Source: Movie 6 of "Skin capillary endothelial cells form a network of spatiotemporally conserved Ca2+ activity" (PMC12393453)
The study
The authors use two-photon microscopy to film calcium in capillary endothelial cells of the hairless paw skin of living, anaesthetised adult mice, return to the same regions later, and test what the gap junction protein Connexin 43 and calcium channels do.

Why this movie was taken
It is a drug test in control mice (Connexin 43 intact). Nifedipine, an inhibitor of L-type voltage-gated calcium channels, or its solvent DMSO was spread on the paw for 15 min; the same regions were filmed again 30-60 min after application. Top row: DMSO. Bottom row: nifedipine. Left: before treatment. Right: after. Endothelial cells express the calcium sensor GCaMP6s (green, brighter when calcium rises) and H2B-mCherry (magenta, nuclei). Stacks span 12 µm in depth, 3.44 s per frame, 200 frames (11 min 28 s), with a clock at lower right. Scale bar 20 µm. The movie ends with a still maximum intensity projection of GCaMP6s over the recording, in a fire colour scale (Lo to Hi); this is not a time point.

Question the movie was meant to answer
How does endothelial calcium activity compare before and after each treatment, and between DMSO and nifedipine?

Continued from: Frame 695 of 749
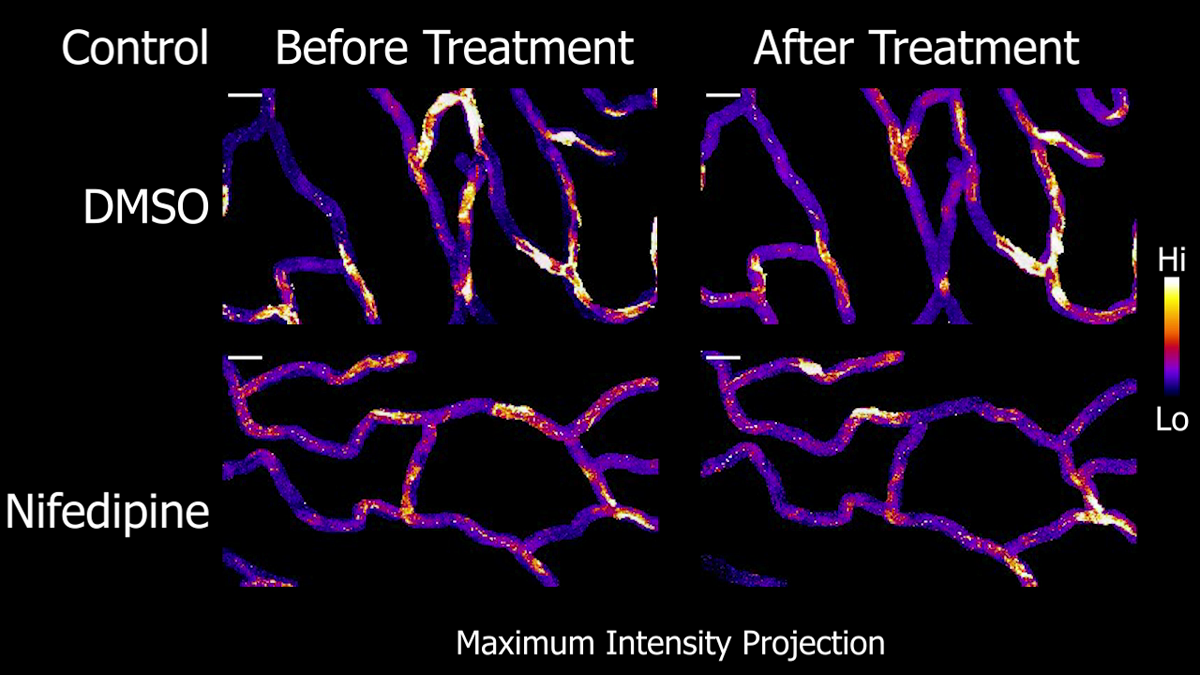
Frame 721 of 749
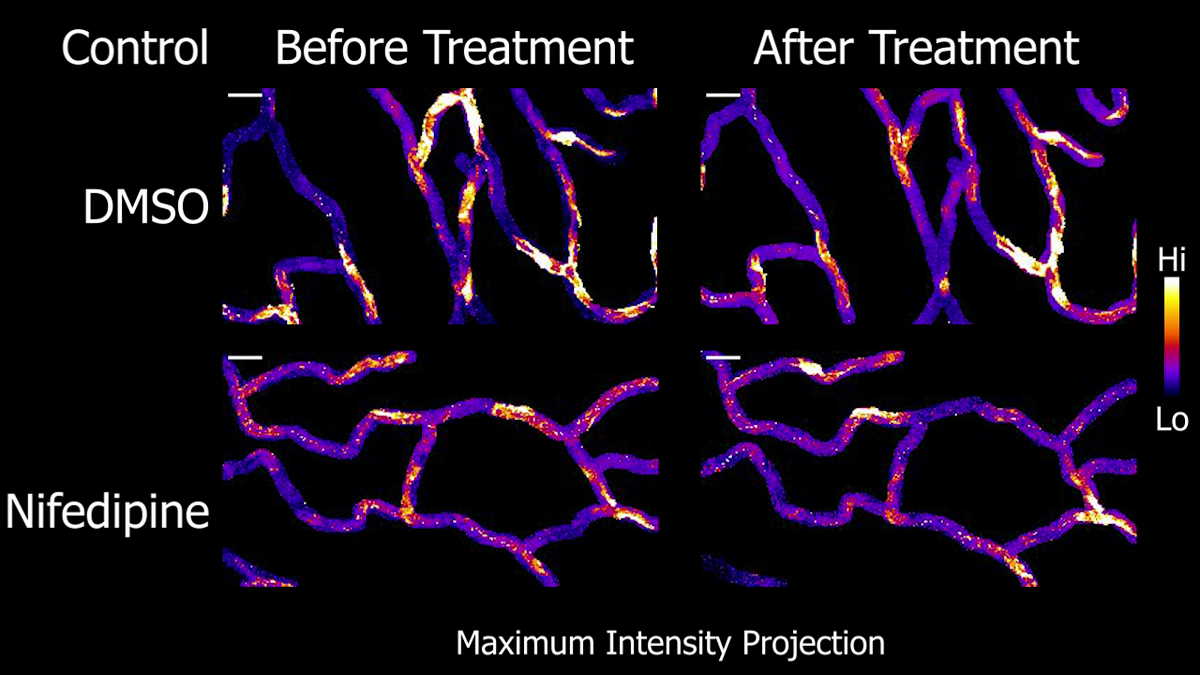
The endothelial cells show no new activity, because this is the finished peak-calcium projection. The reading stands: strong peaks persist after nifedipine, so L-type channels are not required for them if the drug reached these cells, while a maximum cannot show effects on event frequency or duration.

The uppermost capillary of the nifedipine region shows one of the local changes within an otherwise largely conserved pattern. Before treatment, its highest signal lies toward the far end. Afterward that end is slightly lower, and a short stretch closer to the middle, the cell that held the long plateau from 3:30, peaks near the top of the scale. A uniform block of calcium entry would be expected to lower peaks along the vessel rather than move the strongest one, so a change in which cells are ready to fire fits better. Differences in depth or alignment between sessions could contribute.

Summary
Skin capillary endothelial cells act as individual calcium sources that sometimes fire with neighbours. GCaMP6s shows most cells resting at low calcium at 0:00 while scattered cells are high, and this mosaic persists to 11:24. Cells fire repeatedly, for about 10 s, for tens of seconds or in plateaus of over a minute, such as the limb cell high from 9:31 to 10:39 after DMSO. Before DMSO, neighbours at the right-hand junction rose within about 10 s (5:19-5:30), then separated by 6:04. From 6:42 to 8:08, activity advanced slowly around the loop. Across all four recordings, co-activity is weak beyond about 20-30 µm, roughly one or two cells. Local relay may contribute, but the movie does not show its route: in intact resistance arteries, IP3-driven waves pass between endothelial cells without diffusion through gap junctions (PMC12243451), and independent firing or a shared flow stimulus could look similar.

After nifedipine, a cell on the uppermost capillary stayed high from 3:30 to about 4:52 and rose again by 5:09, several sites were active at 6:25, and firing resumed by 11:17 after a lull. Store release and non-L-type entry probably supply this calcium. The closing projection, which is not a time point, shows that mostly the same sites peak high before and after, with local gains and losses in both treatments.

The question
In these regions, nifedipine did not lower endothelial calcium activity. The share of vessel area and time clearly above its own resting level went from about 3% to 4% with nifedipine and from about 10% to 8% with DMSO. Events per site were unchanged with nifedipine (1.9 and 1.9) and slightly fewer with DMSO (3.1 and 2.6), and median durations stayed near 10 s and 14 s. The rank of sites by peak calcium was largely kept in both (correlation about 0.7 and 0.8). Losses at the upper arch and upper-right branch after nifedipine resemble those at the loop's apex after DMSO, while the upper-segment bend, right-hand junction and lower branch peak as high or higher. L-type channels are therefore not required for ordinary activity while Connexin 43 is intact. Drug failure is an unlikely reason: in the companion movie of Connexin 43-deficient mice, nifedipine cut the high-calcium share from about 45% to 12%, against 45% to 41% with DMSO. L-type currents have been recorded in some capillary endothelial cells (PMC13405336), so the contrast suggests that they matter mainly when Connexin 43 is lost. Frames 251, 337, 499 and 613 show events; 721 shows peaks. With one region per treatment and different baselines, modest effects remain open.

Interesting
1. Relay may be less common than it looks. After nifedipine, the connecting capillary lit midway and then at its lower end (4:21-4:31), but later its lower half and middle alternated twice (10:12-10:39). Two cells firing in turn explain this at least as well as a signal passed along. Confidence is low either way. Test by uncaging IP3 in single cells, with and without Connexin 43.

2. A cell may move between episodic and sustained signalling. In the DMSO region, the cell at the right margin fires in separate episodes before treatment (about 0:51-1:26 and 8:01-8:36) but stays steadily raised throughout the later session. Its entry, clearance or flow exposure may have changed. Confidence is low, because only its edge is in view and high sensor signal would look alike. Test with a ratiometric sensor and flow imaging over days.

3. Active cells can border quiet ones. The cell below the junction stayed low beside the limb plateau after DMSO from about 9:31 until 10:43. Coupling may be gated, or the neighbour's stores refractory. Confidence is moderate for the mismatch and low for the mechanism. Test by dye transfer and paired stimulation of neighbours.

